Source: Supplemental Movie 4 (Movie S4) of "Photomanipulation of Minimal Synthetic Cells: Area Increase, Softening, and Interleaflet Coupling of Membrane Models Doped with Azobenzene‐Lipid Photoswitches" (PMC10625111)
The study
The authors use giant unilamellar vesicles (GUVs), cell-sized lipid bilayer vesicles, as minimal cell models. They ask how light affects membranes containing different fractions of azo-PC, a phospholipid with an azobenzene tail that changes shape between trans and cis under UV (365 nm) and blue light.

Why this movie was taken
It belongs to a series in which single GUVs with different azo-PC fractions are placed in an alternating (AC) electric field and irradiated with UV, and their outline is used to measure semi-axes and membrane area. This vesicle is pure POPC, with no azo-PC. It was filled with sucrose and 0.5 mM NaCl and diluted in glucose, which gives a sharp contour. Single panel, phase contrast, no fluorescent dye. The field is 5 kV/m at 1 MHz. Text at the top of the frames gives the time and marks when the AC field and UV illumination are on. Filmed at 8 frames per second, about 30 s. No scale bar in the frames shown; the initial vesicle radius is about 14 µm.

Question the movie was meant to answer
How, if at all, does the shape of a vesicle without azo-PC change during the AC field and UV illumination?

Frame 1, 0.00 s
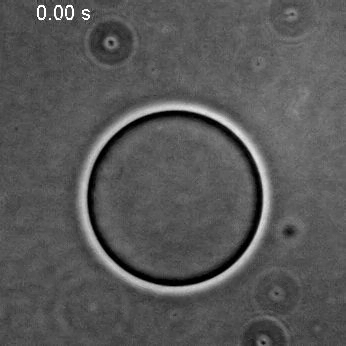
The vesicle is a closed POPC bilayer, a few nanometres thick, enclosing sucrose and a little salt in a glucose medium. The refractive-index difference between the two sugars outlines the membrane in phase contrast. A fluid bilayer bends easily but resists stretching, and water crosses it far faster than sugar or salt, so over seconds the enclosed volume should stay nearly fixed. Shape then depends on how much area the membrane has beyond that needed for a sphere, and some of this excess can hide in thermal undulations too small to resolve.

The AC field will probe that reserve. Because the interior is probably more conductive than the diluted exterior, electric stresses at the membrane should pull the vesicle into a prolate along the field, smoothing out undulations. UV then tests for added area: azo-PC switching from trans to cis is known to expand membranes, but POPC has no azobenzene, so this vesicle controls for heating, photodamage or effects of the field itself.

For now the membrane is at rest, with neither field nor UV marked. Its contour is essentially circular, smooth and unbroken, with no visible undulations, buds or tubes, so the vesicle holds little obvious slack, although hidden excess area cannot be excluded.

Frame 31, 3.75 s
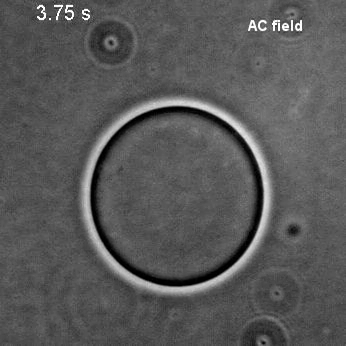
The AC field is now drawing the vesicle into a very slight prolate. The electric stresses concentrate at two opposite poles, and the fluid bilayer yields until rising tension balances them. Nearly all of the elongation is complete within about a quarter of a second of the field coming on at about 1.9 s; only about a tenth more is added over the following two seconds. One axis ends about 2.5% longer and the perpendicular one about 1.5% shorter. The field direction isn't marked, but the long axis presumably follows it.

Lengthening on one axis with thinning on the other fits reshaping at nearly constant volume, as expected for trapped sugar, rather than swelling. An axis ratio of only about 1.04 needs roughly 0.03% more area than a sphere, which smoothed-out thermal undulations could supply with little bilayer stretching. The small response suggests this POPC vesicle has little slack. The contour stays smooth and closed, with no sign of rupture. UV is not yet on, so this is the field-only baseline.

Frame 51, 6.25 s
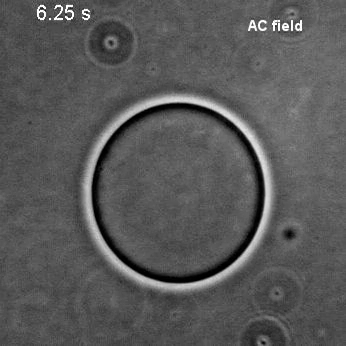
The vesicle is holding an almost steady, slightly prolate shape under the AC field. Both axes match the previous frame to within about 0.1%, and their ratio is still about 1.04, so the electric stresses and membrane tension are nearly balanced. A fluid bilayer has no shear rigidity to hold this shape; what probably limits further elongation is that the easily accessible undulation area is used up and drawing out more costs steeply more tension. Any remaining creep adds only about 0.001 to the ratio, which fits the last undulations being pulled out slowly; vesicles of this size have been found to need 5-7 s to reach full deformation (PMC6096984). That slowness argues against progressive area gain or volume loss through leaky pores, and the contour stays sharp and smooth.

The whole vesicle moves about half a micrometre along its long axis while nearby out-of-focus objects stay put, so it is moving in its medium without further deforming. The small particle beside it moves a similar distance the opposite way along that axis, so this interval shows no shared flow, though a particle this small can diffuse that far. UV is still not marked, so this plateau strengthens the field-only baseline against which any light response can be judged.

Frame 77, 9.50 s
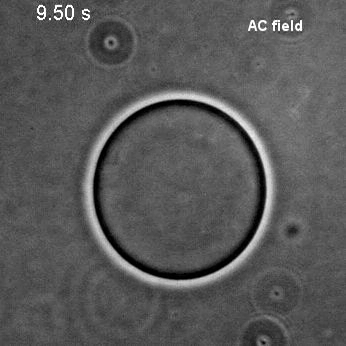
The vesicle stays in the same balance between electric stress and membrane tension, with no measurable shape change. Both axes are unchanged to within measurement error and the axis ratio remains about 1.04, so several more seconds of field draw out no detectable membrane area. Direct stretching of POPC probably contributes little: balancing this field as a simple liquid drop would take a tension of only about 0.01 mN/m, whereas the measured stretching modulus of POPC is near 250 mN/m (PMC11365108), which gives a strain of a few thousandths of a percent. More likely, this tension is simply enough to hold the remaining undulations taut. The contour and its sugar contrast also persist, giving no sign of lasting pores or substantial leakage.

The vesicle drifts about another half micrometre, mainly along its long axis. A small particle beside it now moves a similar distance that way and somewhat sideways, as slow flow would make it do, but a particle this small diffuses as far, so it supports flow only weakly. The stationary ringed objects are probably stuck to the glass or in the optics, so they say little about flow. UV is still not marked, so this remains the field-only baseline.

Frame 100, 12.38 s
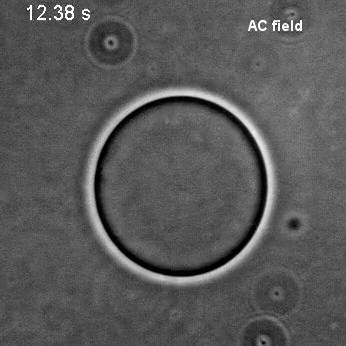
The POPC vesicle remains at its field-only plateau. Its long and short axes match the previous frame to within measurement error, and their ratio is still about 1.04, so nearly three more seconds of electric stress have drawn out no measurable membrane area. Across the whole plateau the ratio has crept only from about 1.041 to 1.044. With UV still not marked, any later change at this constant field would have to be larger or faster than that slow creep.

The vesicle drifts steadily another half micrometre or so, mostly along its long axis, without deforming. The small particle beside it goes the same way but about twice as far, and it darkens as it comes toward focus. Slow flow could carry both, with the large vesicle perhaps slowed by the nearby chamber floor, but a particle this small can diffuse about a micrometre in this time.

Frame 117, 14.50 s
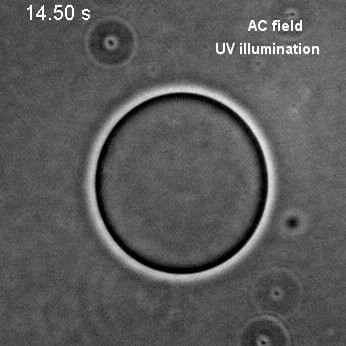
UV is now on, and the POPC vesicle responds with a very small but real extra elongation. UV is marked from 13.0 s; from about 13.3 s the long axis grows by about 0.35% and the short axis shrinks by about 0.15%, lifting the ratio from 1.044 to 1.049-1.050 by about 14.3 s. The step is several times larger than any drift over similar times before UV. The opposite changes of the two axes keep the volume constant, so this is reshaping and not swelling or a focus change.

Near a sphere this needs only about 0.008% more drawn-out area; somewhat more may have been added and held in undulations. In azo-PC membranes, trans-to-cis switching adds area by the percent. POPC has no azobenzene and barely absorbs at 365 nm, so slight warming by the lamp, or a light-induced change in the electric stress, is a more likely cause, but the movie cannot tell which. The smooth, sharp contour gives no sign of rapid photodamage.

The vesicle keeps drifting along its long axis at about 0.2 µm/s just before and just after UV onset. The small particle moves less in that direction, consistent with its own diffusion.

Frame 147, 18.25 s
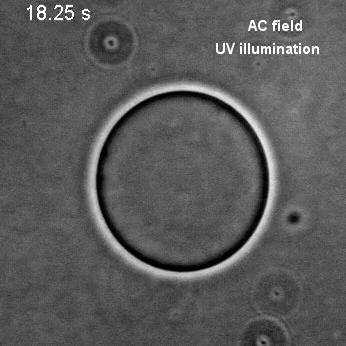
The POPC vesicle holds its slightly greater elongation through about four and a half seconds of UV and then just begins to give it back. The ratio stays near 1.049 until about 17.5 s and is about 1.048 at 18.25 s, compared with 1.044 before UV. The gain at UV onset was therefore a lasting shift of a few seconds, too steady to be measurement noise, but it did not keep growing as light continued.

The size of the shift matters more than its presence. Near a sphere at fixed volume, elongation rises steeply with spare area: 1% extra, if the field drew it all out, would give an axis ratio of about 1.27. The area drawn out here is about a hundredth of that, although undulations may hold some more. The persistent sharp, closed contour shows no obvious photodamage or leakage, as expected for a lipid without azobenzene.

The vesicle drifts a little under 0.4 µm. Its motion along the long axis slows from about 0.2 to 0.05 µm/s or less between about 15 and 17 s; the nearby particle moves about twice as far in a similar direction. The slowing follows UV onset by two to three seconds, so a light-driven convection is possible, as is a chance change in slow flow.

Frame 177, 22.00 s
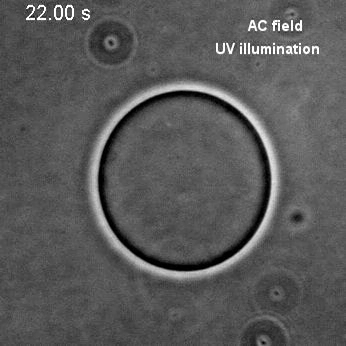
The POPC vesicle is slowly rounding up again while UV and field both stay on. Its ratio eases from about 1.048 to 1.045 over these four seconds, the long axis shortening as the short one widens, so about three quarters of the small gain at UV onset is now gone. The enclosed volume holds to about 0.1%, so the membrane is returning area to undulations, or the electric stress is weakening slightly, with no swelling.

A relaxation under continuing light argues against steady accumulation of area by photo-oxidation or sustained loosening of lipid packing, since either should lengthen the vesicle further. A transient effect of switching the lamp on, followed by slow readjustment of tension, fits better, though its origin is a guess. The closed contour and its sugar contrast persist, again without signs of lasting pores.

The vesicle's drift has turned: it moves about 0.3 µm, now mainly along its short axis, while the nearby particle moves about 0.5 µm the same way and the ringed objects stay put. That shared direction is compatible with wandering flow of the medium, though the particle's diffusion limits the inference.

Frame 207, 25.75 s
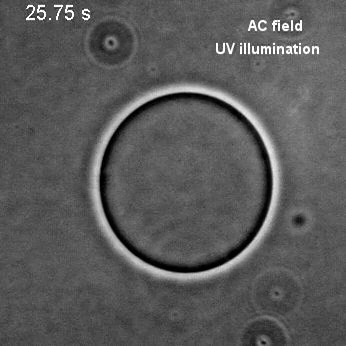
The POPC vesicle has now lost all of its small UV-onset gain and is back at its field-only shape after nearly 13 seconds of UV. The ratio falls from about 1.045 to 1.043, at or just under the value before UV, with the long axis shortening by about 0.2% and the short axis recovering. The volume implied by the two axes stays within about 0.1%, which makes a hidden trade-off between membrane expansion and swelling unlikely.

If the field drew out 0.1% of added area at fixed volume, the ratio should reach roughly 1.09. Nothing near that has appeared, so any lasting UV-driven change in POPC packing must be far smaller, unless tension and undulations keep new area from showing. The continuing decline means membrane tension or electric stress is still readjusting slowly.

The vesicle shifts about 0.35 µm, about equally along its two axes, and along the long axis it now moves opposite to its earlier drift. The nearby particle moves about half a micrometre in a similar direction, again consistent with wandering flow plus diffusion.

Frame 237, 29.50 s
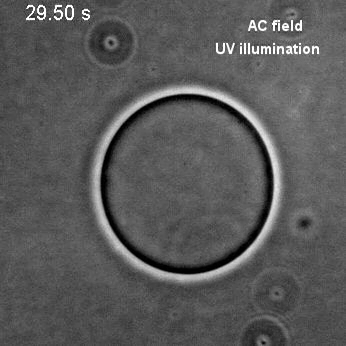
The POPC vesicle ends up very slightly rounder than it was before UV came on. After about 16 seconds of illumination the ratio has eased from 1.043 to about 1.041, compared with 1.044 just before UV and about the same as two seconds after the field came on. The field label remains, so area freed by looser lipid packing should have had time to appear as elongation; instead the vesicle has given some back. A small rise in tension or a slightly weaker electric stress could do this, and the movie does not separate them. The smooth, closed contour with its sugar contrast gives no sign of buds, lasting pores or gross photodamage.

As a control, this argues against field creep or UV heating as a source of large deformation under these conditions. It is one vesicle, and field and light both stay on, so recovery is untested.

The vesicle drifts about 0.3 µm diagonally, while the nearby particle moves about 1 µm, mostly away from it along the short axis; their unequal paths suggest diffusion adds substantially to any shared flow.

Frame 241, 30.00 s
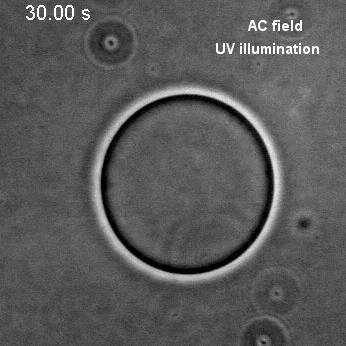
The POPC vesicle does not visibly change over this last half second: both axes are the same to within measurement error and their ratio is about 1.04. The membrane remains near balance between electric stress and tension after 17 seconds of UV, with a smooth, closed contour and undiminished sugar contrast. The interval is too short to add much to the test, but it shows no late yielding or rupture while field and light are both on.

The vesicle itself barely moves, while the small particle beside it jitters by about 0.2 µm, which thermal diffusion alone could produce, so neither motion points to a light response. Without azobenzene, this membrane has gained no lasting area under UV: its brief extra elongation of about 0.005 in the ratio has gone, and the slight prolate that remains is best attributed to the AC field.

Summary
The vesicle is a fluid POPC bilayer around trapped sucrose. It bends easily, but water flow across it is limited by osmotic balance, so its volume stays nearly fixed and any change of shape needs spare membrane area. At 0.00 s the contour is circular and the membrane at rest. The AC field comes on at about 1.9 s and within about a quarter of a second draws the vesicle into a slight prolate: one axis is about 2.5% longer, the other about 1.5% shorter, the ratio about 1.04. This fits reshaping at constant volume, probably by smoothing thermal undulations until rising tension balances the electric stress. The ratio then creeps only to about 1.044 by 12.38 s. UV comes on at 13.0 s. Within about 1.3 s the ratio rises to 1.049-1.050, holds until about 17.5 s, then declines under continuing light to 1.043 at 25.75 s and 1.040 at 30.00 s. The contour remains smooth, closed and sharp, with no sign of buds or lasting pores. The vesicle drifts a few micrometres.

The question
Without azo-PC, the vesicle elongates slightly in the AC field and shows almost no further change during 17 s of UV: only a transient rise of about 0.005 in the axis ratio, which then reverses. Comparing 0.00 s with 3.75-12.38 s shows the field effect; comparing 12.38 s with 14.50, 18.25, 25.75 and 30.00 s shows the small UV-timed rise and its loss. The rise needs only about 0.008% more drawn-out area, though undulations may have held somewhat more. In the companion movie of a 10 mol% azo-PC vesicle in the same field, the ratio jumps from 1.09 to 1.42 within about 1.5 s of UV and stays above 1.41, so the POPC response is tiny beside it. This agrees with reports that UV does not visibly change pure POPC vesicles (PMC11187966). One vesicle cannot show variability, and the missing azobenzene as the reason rests on that comparison. Recovery is untested because field and light stay on.

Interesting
1. The vesicle elongates a little just after UV onset and then relaxes. The timing and the opposite changes of the two axes make it a real reshaping at constant volume; the cause is unknown. Slight warming or a changed electric stress are guesses, and the later decline is unexplained by steady heating or oxidation. In a related setup UV did not measurably warm the chamber (PMC6096984). Repeating the run with UV off, and with several UV intensities, would test whether light is the trigger.

2. The vesicle has a very small area reserve. A ratio of 1.04 at fixed volume needs only about 0.03% more area than a sphere. It may be osmotically taut, so that tension limits elongation. I am fairly sure of the geometry, less of the cause. Stepping field strength before and after mild osmotic deflation, while analysing contour fluctuations, would show how undulations and tension set the shape.

3. The vesicle drifts over 2 µm along its long axis up to about 15 s, slows two to three seconds after UV onset, and later reverses in that direction. Wandering flow is likeliest; field non-uniformity or UV-driven convection is possible. Confidence is low with one small, diffusing particle nearby. Many tracers, with field and light switched independently, would test this.

